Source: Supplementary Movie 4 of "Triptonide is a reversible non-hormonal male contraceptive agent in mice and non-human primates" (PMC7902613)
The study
The authors give triptonide, a compound purified from the Chinese herb Tripterygium wilfordii, by mouth to adult male mice and cynomolgus monkeys, and examine sperm shape, motility and counts, testis histology, hormones and fertility during dosing and after it stops.

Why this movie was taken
It belongs to the long-term dosing test in mice. It shows epididymal sperm from C57BL/6J males given a single daily oral dose of triptonide, 0.8 mg/kg body weight, for 6 months. Companion movies show sperm from vehicle-treated males (4 weeks) and from males dosed for 4 weeks or 3 months. Single greyscale panel, with no fluorescent marker described; sperm heads and tails are seen directly. There are 196 frames; no clock or scale bar is visible in the two frames checked, and frame interval and scale are not given. The supplement's description carries a stray label, "Movie 3", but the caption and file order both point to Movie 4.

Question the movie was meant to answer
What is the shape of epididymal sperm after six months of daily dosing, and how, if at all, do they move?

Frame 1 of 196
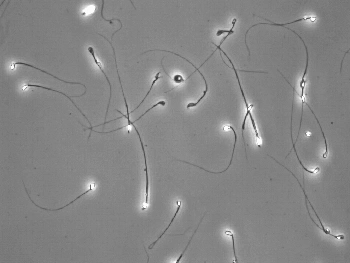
A mouse sperm joins a hooked, DNA-packed head to a flagellum whose midpiece carries a sheath of mitochondria and whose longer principal piece tapers toward the tip. Along the whole tail, dynein motors slide the axoneme's microtubules to make travelling bends. Spermatids build this form in the testis, condensing the nucleus, assembling the tail and shedding cytoplasm, and sperm gain the capacity to swim in the epididymis. Six months of dosing spans many rounds of spermatogenesis (about five weeks each in mice), so these cells were made under continuous exposure. The movie asks whether they are built properly and can beat and progress.

The tails have clearly been assembled: long, tapering flagella extend from most cells. Head architecture looks widely abnormal, with compact, rounded or knob-like heads, several seemingly folded back at the neck, and little of the clear sickle profile expected. Swellings at the neck or along some tails may be retained cytoplasm or bent segments. In other work, loss of the spermatid protein SPEM1 gives similar bent-back heads with cytoplasmic remnants, making failed late spermiogenesis a plausible cause, though overlapping cells, viewing angle and phase halos obscure detail. Some tails curve deeply or double back, but one frame cannot separate a beat from a fixed bend.

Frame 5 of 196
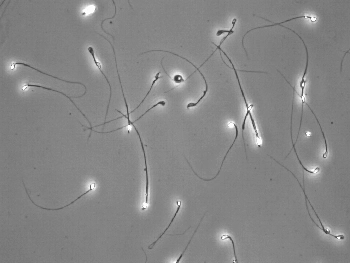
A few of these sperm still have working flagellar motors, but most tails are still. In the sperm with the strongly curved neck near the centre, a deep bend moves smoothly from mid-tail toward the tip while a shallow opposite curve forms behind it. This is the base-to-tip wave expected when dynein sliding is switched around the axoneme, so ATP supply and at least part of the motor machinery are probably intact in this cell. Its head swings only slightly, with no clear forward travel yet. A sperm at the lower edge also rocks its head and bends at the neck, and the upper-right sperm shifts its distal curve. The tail at the top edge, whose head is out of view, is the liveliest: bends of both directions run toward its tip, about half a beat in these frames.

Most neighbours keep the same outline, including several deeply curved tails, so those curves are not clear beats over this interval. They could be fixed, paused or slow, or the cells could be stuck to the glass. The unknown frame interval prevents judging absolute beat rate.

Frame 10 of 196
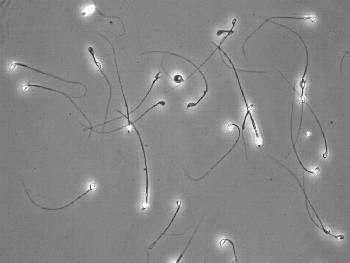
Beating continues in the same few sperm, and it is still not carrying them forward. In the centre cell the distal bend keeps moving toward the tip while the curve at the neck tightens into a hook. The shallow reverse bend between them has straightened, so both remaining curves turn the same way. This beat looks one-sided, which would turn a cell more than push it straight ahead. A bent neck or unequal dynein activity around the axoneme could cause that. Its head shifts only slightly.

The sperm at upper right straightens its proximal tail and forms a sharper mid-tail bend while its head stays put. A tail at the top edge sweeps widely sideways, and the sperm at the lower edge rocks its hooked head. Stationary heads on beating tails suggest sticking to the glass or inefficient thrust.

One tail counted as still is not wholly so: the doubled-back tail at upper left changes the bow of its shaft by one or two hundredths of a tail length while its loop persists, perhaps through weak beating. Most of the others hold their shapes, so their curves may be fixed or the cells quiescent.

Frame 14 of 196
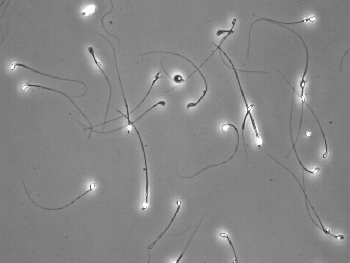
The few active sperm are passing bends down their tails, but still making little headway. In the centre cell the curve at the neck opens and travels into the mid-tail, while the older distal bend flattens as it nears the tip. A shallow reverse bend reappears between them, so the beat is better described as strongly asymmetric than purely one-sided: dynein can bend this axoneme both ways, but one direction dominates. Its head shifts only slightly, which could be recoil as much as progress.

The sperm at the lower edge unbends the curve behind its neck and its head swings outward. That curve is therefore flexible and probably dynein-driven, but the head still meets the tail at a clear angle, so a fixed bend at the joint itself remains possible. Its tail a short way behind the head hardly moves, as if held there. The upper-right sperm moves its mid-tail bend toward the tip with its head nearly fixed, and the tail at the top edge reverses its curvature.

The doubled-back tail at upper left again shifts its shaft slightly; the remaining sperm keep their shapes.

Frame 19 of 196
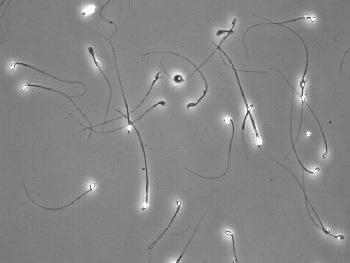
The centre sperm completes another clean stretch of wave propagation, and this time its head moves steadily. Its large mid-tail bend travels into the distal tail while the proximal tail straightens and then begins to curve slightly the opposite way, as expected when dynein activity switches sides behind an advancing wave. The old bend near the tip is replaced by the incoming bend. The head shifts away from the bulk of the tail by only a small fraction of tail length. That could be a little thrust or the recoil half of a beat; return of the head on the next beat would favour recoil. A tight curve remains right at its neck, so a structural angle there, steering the beat to one side, is possible.

The lower-edge sperm keeps swinging its head as its neck region straightens. The upper-right sperm passes its bend toward the tip around a nearly fixed head, and the tail at the top edge deepens its S-curve. At upper left the doubled-back tail returns close to the outline it had a beat earlier, which suggests a weak rhythm rather than drift. The others remain still.

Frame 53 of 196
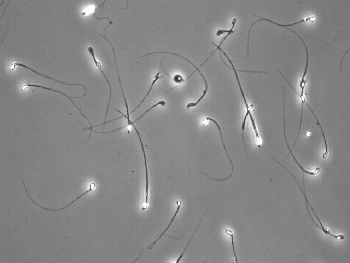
The centre sperm is turning rather than swimming away. Over about two beats of some 17 frames each, its head moves by roughly a quarter of the tail length in the direction of its neck hook, while the centre of the cell shifts only slightly, so most of the displacement is rotation. The axis steps round as the tight neck curl opens and its bend enters the mid-tail, then pauses while the next curl builds. Simple recoil would cancel over a beat, so this supports an asymmetric beat whose sideways force is not cancelled; a structural neck angle or uneven dynein activity could produce it.

The lower-edge and upper-right sperm keep beating with almost no net displacement of their heads, so motor activity alone is not giving progression; adhesion could contribute. The top-edge tail, its head out of view, beats about twice as fast as the centre cell with bends to both sides and stays in place. One sperm at right that had seemed still slowly swings its distal tail by about a tenth of its length around a fixed head, probably through weak beating, though fluid drift could contribute. The upper-left doubled-back tail keeps undulating weakly. Most other sperm remain immobile with unchanged bends.

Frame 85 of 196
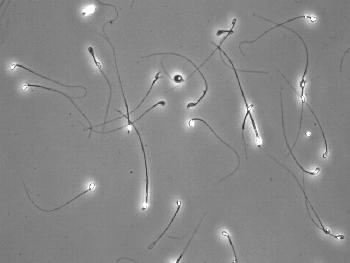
The centre sperm is circling almost in place: its motor works, but the beat yields rotation instead of progress. From one beat to the next at the same phase, its head moves by less than a tenth of tail length and the tail shifts the opposite way, so the cell turns by about fifteen degrees. Its mid-tail moves about as far as its head, so the cell is creeping round a very tight arc rather than pivoting on its middle. The main head jump again comes as the neck curl opens and the bend passes into the mid-tail. Dynein switching therefore repeats reliably, and the fault is probably a persistent bias, structural or regulatory.

The lower-edge, upper-right and top-edge sperm beat on without travelling. The lower-left sperm, previously still, sharpens a single bend just short of mid-tail and moves it slowly toward the tip. A bend that travels from base to tip while the head and tail end stay put suggests weak dynein activity more than passive drift. At upper left the doubled-back tail keeps its loop, but its shaft undulates weakly and drifts toward its neighbour. The end of the loop meets the neighbour's tail, so that contact could be holding it folded.

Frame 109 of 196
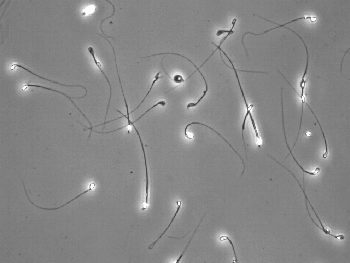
The centre sperm keeps turning in a tight circle: over one full beat its axis swings by about twenty degrees, somewhat more than in the preceding beats. At matching phases its head has moved toward the inside of the neck hook by a little under a tenth of tail length while the tail has moved the opposite way. The centre of the cell advances only a few hundredths of tail length, so little of the beat becomes travel. Most of the head's movement comes as the neck curl opens and the principal bend runs into the mid-tail. The head shifts less while that bend continues toward the tip and a new one builds at the neck. The opposing proximal bend is shallow and brief, so its sideways force probably cannot cancel the turn.

The upper-right and top-edge sperm still beat without travelling. The lower-edge sperm falters: its head swings shrink to less than half their earlier size and it hovers partly hooked, so its motor is probably weakening or pausing. The lower-left sperm's bend advances to about seven-tenths of the way along the tail, then broadens and stops, as if one slow wave ran down and no new one started. The upper-left doubled-back tail keeps undulating weakly; most other sperm remain immobile.

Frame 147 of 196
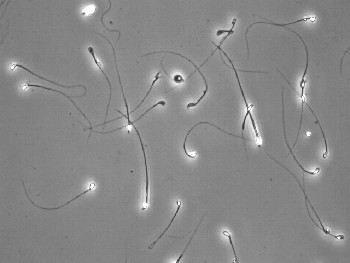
The centre sperm keeps burning energy on turning: over about two beats its axis has swung by roughly forty to fifty degrees, while the centre of the cell shifts by only about a tenth of tail length. In the latest full beat, head and tail again move opposite ways, turning the axis by nearly twenty degrees, close to the previous rate. The bias therefore persists through repeated dynein cycles. The head pauses while the old bend runs off the distal tail and the neck curl rebuilds, then steps as that curl opens into the mid-tail. The tail now overlaps two immobile neighbours without stopping the turn, so it is probably not firmly trapped there.

The lower-edge sperm stays partly hooked with shallow head swings for about two of the centre cell's beats, then straightens fully and quickly at the end. Its motor is therefore intermittent and had not failed. The upper-right and top-edge sperm still bend without travelling. The lower-left tail stays essentially unchanged, so its single slow bend has not been followed by another. The upper-left doubled-back tail still shifts slightly; most others remain immobile.

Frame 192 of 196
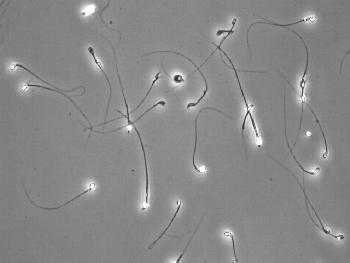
The centre sperm still converts its flagellar work into rotation rather than progression. At comparable phases two beats apart, its axis has turned about forty-five degrees while the centre of the cell shifts by only about a tenth of tail length. The neck curl builds gradually as the head draws inward, then the head swings out quickly as the curl opens and a shallow reverse bend follows. The latest beat takes about 20 frames or a little more instead of 17, yet it turns the cell as far, so the bias is separable from beat rate and is probably structural or regulatory. Its tail swings clear of the neighbours it had overlapped, further evidence that they did not hold it.

The lower-edge sperm has recovered full strokes, hooking and straightening about every 20 frames, slightly slower than before it faltered; a reversible pause fits better than permanent failure. The upper-right and top-edge sperm still bend without travelling. At upper left the shaft of the doubled-back tail has moved down against its neighbour, narrowing the loop.

Most sperm remain immobile with misshapen heads or persistent tail curves. In this field, assembled tails and a few working motors never yield sustained forward swimming, although adhesion may contribute.

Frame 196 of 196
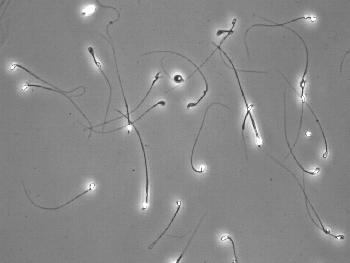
The centre sperm ends the movie partway through another beat, with bend initiation and propagation still coupled. Its neck curl deepens smoothly while the older bend runs off toward the tail tip, leaving a longer, nearly straight stretch between two bends of the same direction. The head barely moves. This matches the slow loading phase seen before each outward head swing, so the motor is still cycling with the same lopsided pattern, probably from a structural or regulatory bias.

The lower-edge sperm re-forms its neck hook as its head swings inward, and the top-edge tail reverses its main curve. The upper-right tail shifts only slightly around a fixed head. The remaining sperm keep their shapes.

In this field after six months of dosing, most sperm are misshapen and immobile, and the few active flagella bend or turn the cell without sustained progression. Adhesion remains possible, and assigning the defect to triptonide requires the vehicle movie.

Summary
A sperm swims when dynein sends alternating bends down its flagellum and the sideways forces nearly cancel, leaving thrust. In this field the spermatids had assembled long tails, but many heads are compact, rounded or apparently folded back at the neck (frame 1). About four of roughly twenty sperm beat clearly. The centre sperm bends repeatedly from neck to tip, about every 17 frames and nearer 20 at the end. Its neck never uncurls to the other side, and from frame 1 to frame 196 the cell rotates by about 200 degrees, near 18 degrees per beat. Its head circles at about a quarter of a tail length and the centre of the cell ends only about a third of a tail length from its start. The top-edge tail beats about twice as fast, with bends to both sides. The upper-right sperm beats around a fixed head. The lower-edge sperm falters from about frame 85 to 140, then recovers. Weaker movement appears elsewhere: the upper-left doubled-back tail undulates slightly, and the lower-left tail passes one slow bend (about frames 65 to 105). Most others stay still.

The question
Largely answered for this field. After six months of dosing, most visible sperm have abnormal-looking heads or necks, and several have strongly curved or doubled-back tails. Most are immobile, and none swims forward in a sustained way. In the vehicle movie (Supplementary Movie 1) most heads show a clear hook and most tails beat with alternating bends, so the head defects and the scarcity of beating are real differences between these fields. Yet most vehicle heads also stay in place and only a few sperm travel, so adhesion in the preparation probably explains part of the missing progress here. The 3-month movie shows similar abnormal heads, with one sperm still swimming about a tail length. One field per condition cannot give a population rate. The bent-back heads resemble those of SPEM1-null sperm, and a failed interaction of junction plakoglobin with SPEM1 is the proposed mechanism [PMC11117788]; nothing in this movie reports it.

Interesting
First, the centre sperm turns the same way on every beat, by roughly 13 to 25 degrees, and keeps turning when its beat slows, so a lasting bias rather than failing power probably blocks progression. In other work, mouse sperm that roll can turn an asymmetric beat into a straight path, while those that do not roll swim in circles [PMC4354980], so lost rolling near the glass is a second explanation. I am confident of the rotation, less so of its cause. High-speed tracking in free fluid, then electron microscopy of neck and axoneme, would separate these.

Second, where heads are visible, beating and still sperm share similar abnormal shapes, so head shape alone probably does not decide whether the motor runs. Still cells could be dead, short of ATP, stuck or mechanically blocked, and the lower-edge sperm shows that a motor can pause and restart. Viability dye, ATP measurement and reactivation of demembranated sperm would distinguish these; confidence is moderate.

Third, the upper-left tail keeps its loop while its shaft undulates about every 20 frames and drifts toward a neighbour, whose tail the loop's end meets. The loop could be a local structural defect or be held by that contact, with weak beating moving the rest. Confidence is low; gentle flow on non-stick glass and electron microscopy of the loop would test it.

